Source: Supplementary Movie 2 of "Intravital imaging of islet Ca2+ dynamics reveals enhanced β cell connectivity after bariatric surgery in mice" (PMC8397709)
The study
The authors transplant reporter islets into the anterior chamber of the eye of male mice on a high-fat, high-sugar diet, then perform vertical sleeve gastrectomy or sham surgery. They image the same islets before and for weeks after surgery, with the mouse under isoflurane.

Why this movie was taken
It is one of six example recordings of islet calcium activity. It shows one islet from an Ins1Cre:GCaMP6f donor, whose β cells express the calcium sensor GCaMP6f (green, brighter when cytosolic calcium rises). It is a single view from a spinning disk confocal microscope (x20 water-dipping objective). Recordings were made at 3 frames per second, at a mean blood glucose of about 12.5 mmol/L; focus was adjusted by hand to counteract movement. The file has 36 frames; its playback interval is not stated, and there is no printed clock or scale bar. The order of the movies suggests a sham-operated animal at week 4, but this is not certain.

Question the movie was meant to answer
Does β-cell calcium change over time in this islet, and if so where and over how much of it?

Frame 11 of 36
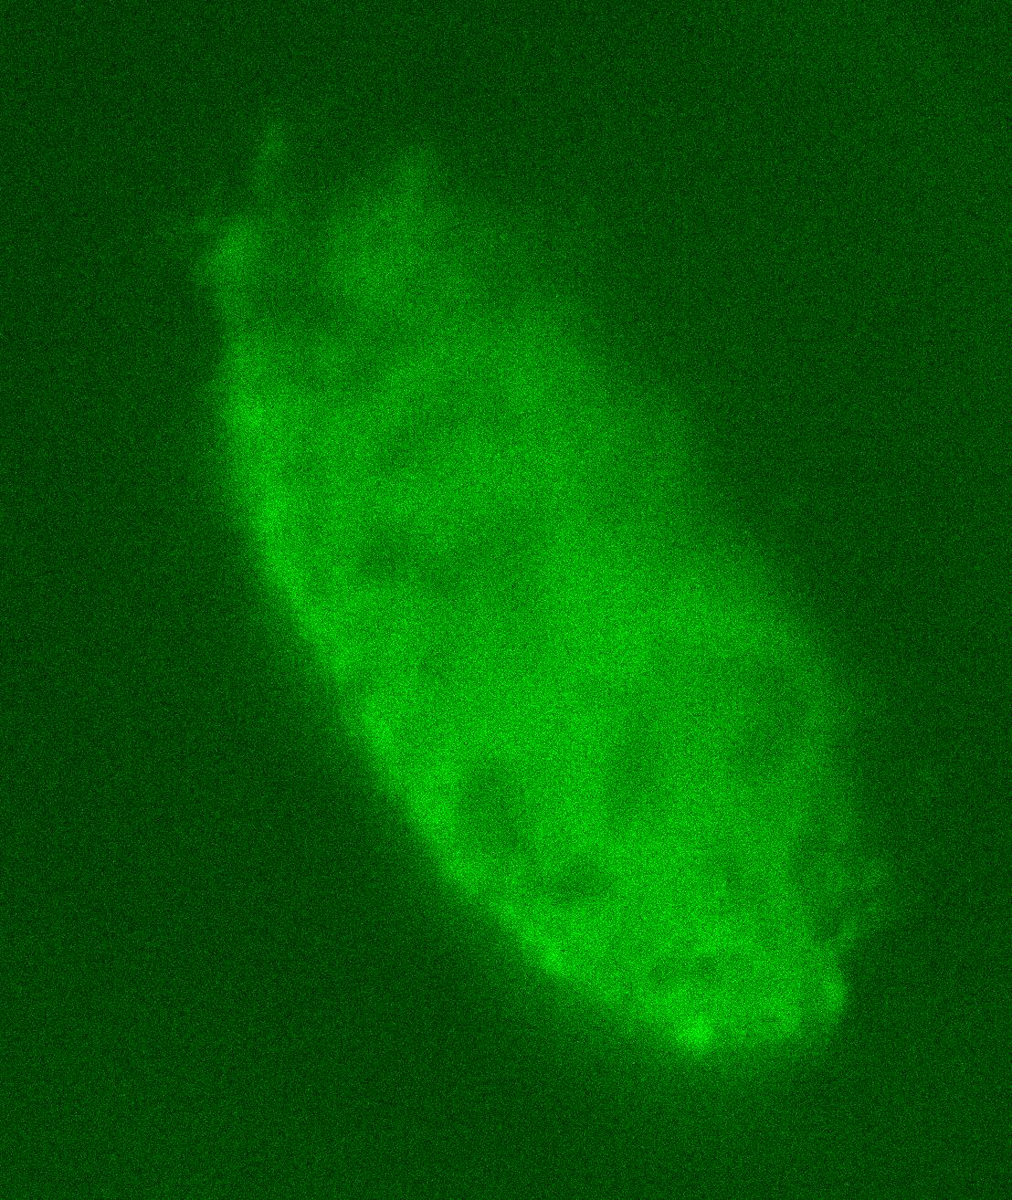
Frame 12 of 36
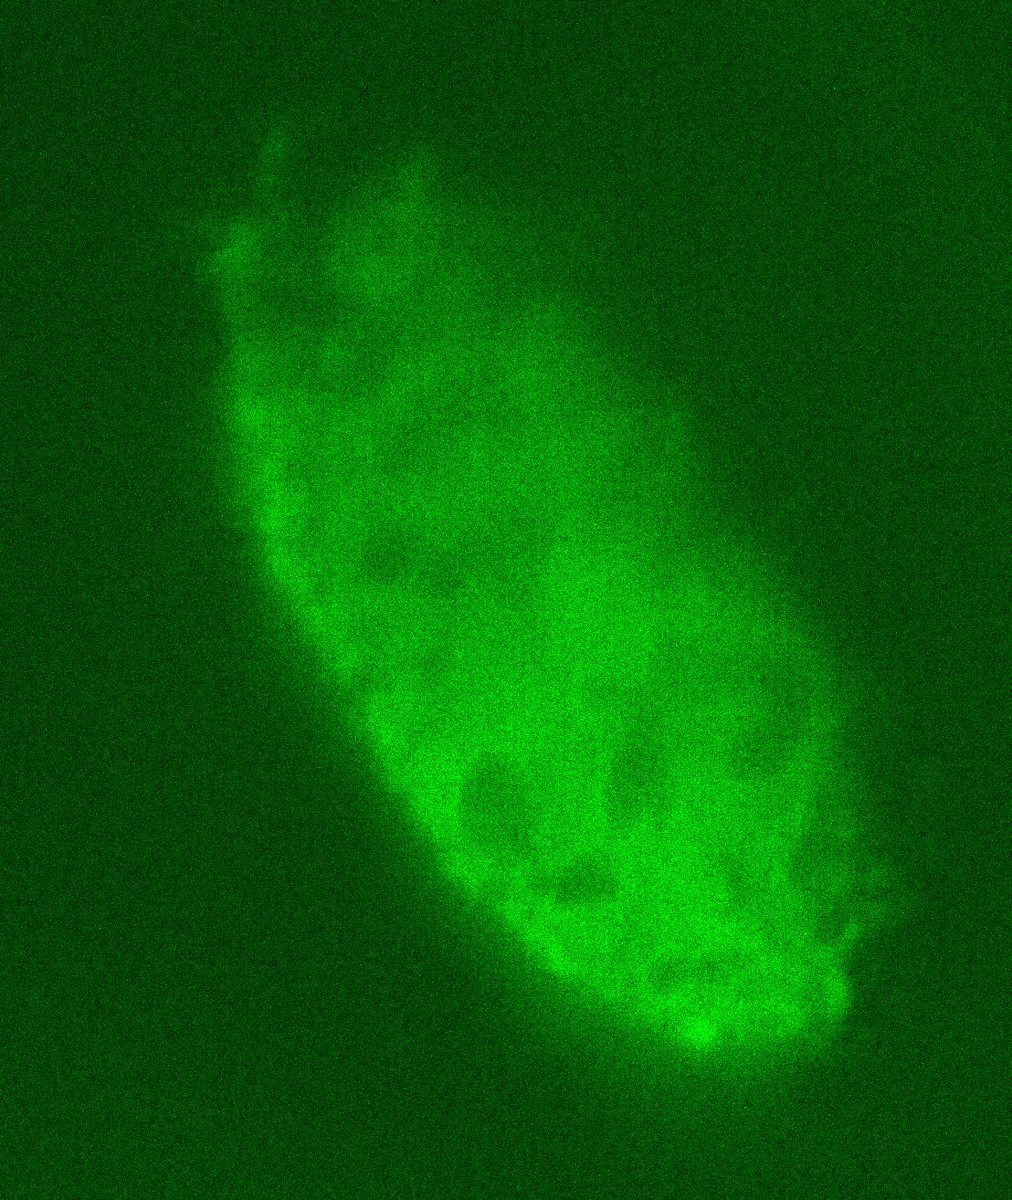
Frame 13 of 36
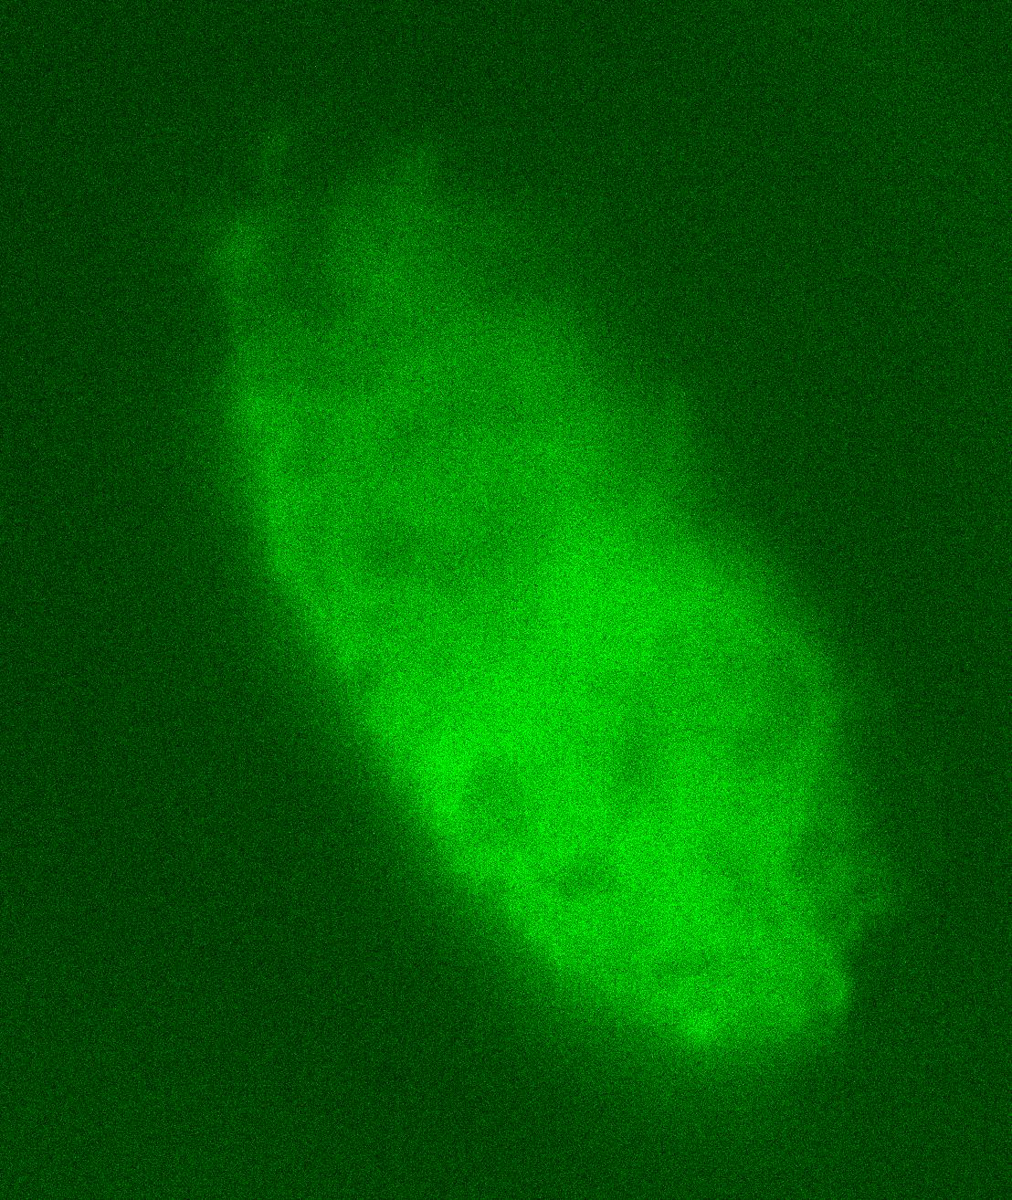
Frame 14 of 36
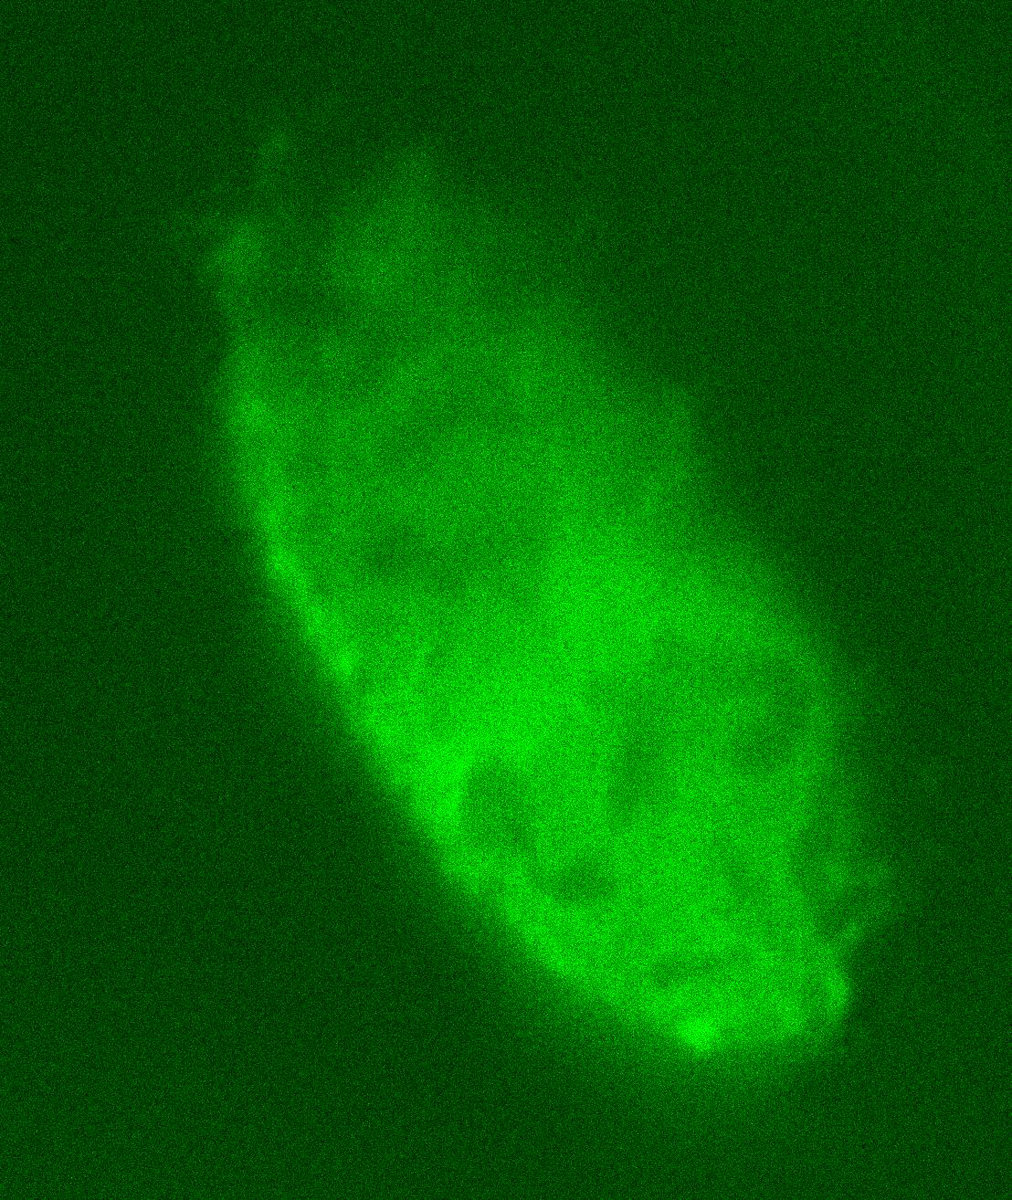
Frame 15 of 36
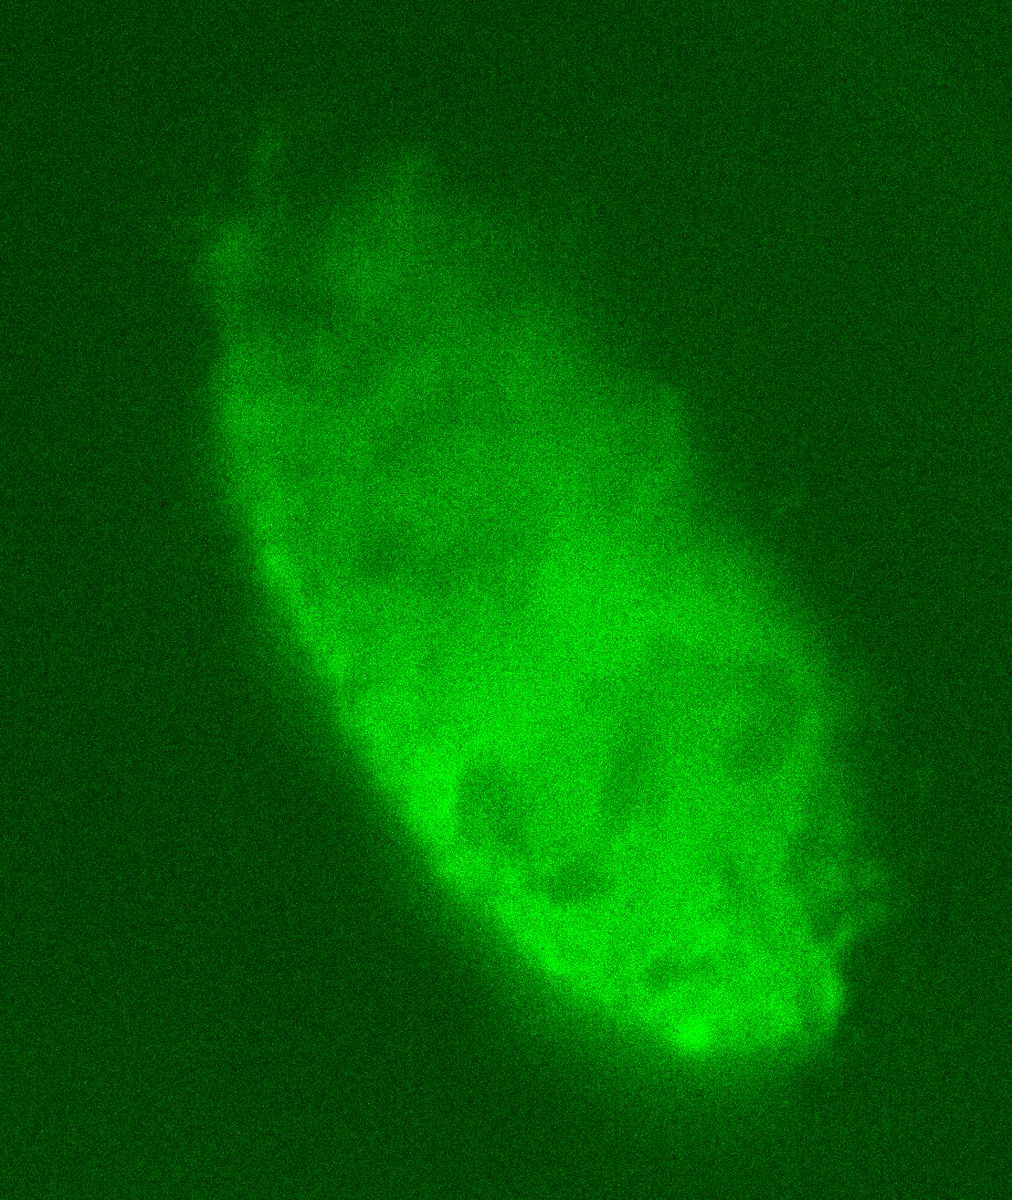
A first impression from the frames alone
The calcium rise stops at a fairly stable internal border instead of recruiting the whole islet. Seen: from frame 11 the lower and middle islet brighten strongly while the upper third gains little. The border stays in roughly the same place through the plateau (frames 14-20), and no front advances beyond it during several frames of sustained activity. The upper cells carry visible GCaMP6f, so they could report a rise in principle. Established: connexin 36 coupling normally helps β cells respond together, and poorly coupled or less excitable areas can limit spread. Inference: the upper cells may be weakly coupled, less excitable, already saturated on a high steady level, or cut at a different depth. A border that holds for the whole event looks more like a stable functional domain than a wave caught in transit. The background does not mention it.

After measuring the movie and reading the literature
Islet calcium wave halts two-fifths along
In this transplanted mouse islet the one calcium rise recorded sweeps up from the lower end, stops about two-fifths of the way down from the top and holds there until it fades, although the upper part did respond in the movie listed as the same islet four weeks earlier.

Beta cells in an islet are electrically coupled, so a calcium rise often sweeps across it (established). The single event in this movie does not finish the sweep. From frame 11 the lower islet brightens and the front moves up from 0.49 of the long axis to 0.41 by frame 14. It then stays at 0.39-0.41 in 10 of 10 frames to frame 23, while the lower cells climb to about twice rest and decline. Above it cells change little: about 1.0-1.2 of rest in most frames, or about 1.2 on average with late frames as baseline. The border is a graded oblique belt.

Whether this is a lasting border, and why the wave stops, is untested: there is one event, one plane, and no KCl or coupling test. It is not an obvious optical artefact. Resting brightness and fine contrast are alike on both sides. The tip does dim for good, probably from drift or tilt, but the border is at the same place with either baseline. Glow from deeper cells could still account for the small upper rise.

The best control is Movie 1, listed as the same islet at week 0. There the wave crosses this position and the upper tissue responds, less strongly; the top four tenths fall below half-maximum at frames 24-31, the rest at 37-45. A similar border appears in recovery, but it creeps downward. This argues against a permanent wall and for a region where excitation was harder to sustain, and where the week-4 wave fails (inference). Two measurements weaken a stronger story: by own half-maximum the upper part is only slightly late, and in Movie 6 the upper half also tends to switch off earlier yet is fully recruited in both events. Of five other movies, only Movie 4, labelled a partial wave, also leaves out a cap; Movie 3 is inactive.

The paper partly contains this. Its text cites Movie 2 as activity that did not advance across the islet, whereas its figure and movie description call week 4 a full wave. Fig. 2aii plots the upper area rising far less than the other two. The pixels fit 'partial' better than 'full'. A front that halts, and its place, are not described in what was read.

Incomplete waves in eye-engrafted islets of obese or hyperglycaemic mice are known (PMC11177084; PMC11996457 abstract). This is a clear example of a known behaviour; what is left as new is small, and needs repeated events in several planes.

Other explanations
1. Stable anatomical or coupling domain with a fixed border (the reader's reading), about 15%. For: constant position in the event; the upper part responds weakly and briefly in Movie 1. Against: crossed in Movie 1, where the recovery border moves; needs repeated events, not available.
2. Optical depth, tilt or focus, about 10%. For: hand focusing, breathing blur, lasting dimming of the tip. Against: similar resting brightness and local contrast on both sides, border unchanged with pre, late or blur-matched baselines.
3. Upper cells already saturated on a high steady calcium level, under 5%. Against: resting F is not higher above the border, and the upper cells rise at week 0.
4. The small upper rise (about 1.2) is glow from deeper or neighbouring cells. Open: added signal 0.12 of the axis above the border is 12 units against about 1-2 at a comparable distance outside the islet's edge, so lateral haze is too little, but deeper active cells could supply it.
5. Wave caught in transit. Against: constant front f14-23, through the decline.

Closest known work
Nearest: PMC11177084 (opened, passages): beta-cell GCaMP6f islets in the eye; in obese mice waves tend to cover a smaller share of the islet cross-section; KCl evokes a whole-islet response in receptor-null islets in vitro. Same: incomplete waves. Left as new: only the position and hold of one front, in one event.
PMC11996457 (opened, abstract only): high-fat diet or hyperglycaemia gives 'incomplete and abortive Ca2+ waves' in eye-engrafted islets. Same kind of event; border stability not seen in the abstract.
PMC5743929 (opened, passages): wave sizes vary in slices; reach in the model depends on metabolic state and local connectivity.
PMC11820133 (opened, passages): 3D light-sheet; the network is regionally stable while the wave axis rotates in 57% of 25 islets, so one event cannot show a lasting border.
PMC3855743 (opened, passages): waves across slices; no stationary border in the passages read.

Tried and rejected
Saturation, lateral drift, blur, baseline choice and lateral haze as the cause of the border. A fixed border shared by weeks 0 and 4: not supported, because the Movie 1 border moves. 'Last on' for the upper third: weakened by the own-half-maximum test; a fixed 1.35 threshold had made it look later because its rise is small. Early switch-off as special to this islet: weakened by Movie 6. The front tracker was unreliable in Movie 1 f15-27. Ratio maps of Movies 4 and 5 are affected by motion, so only band averages are used.

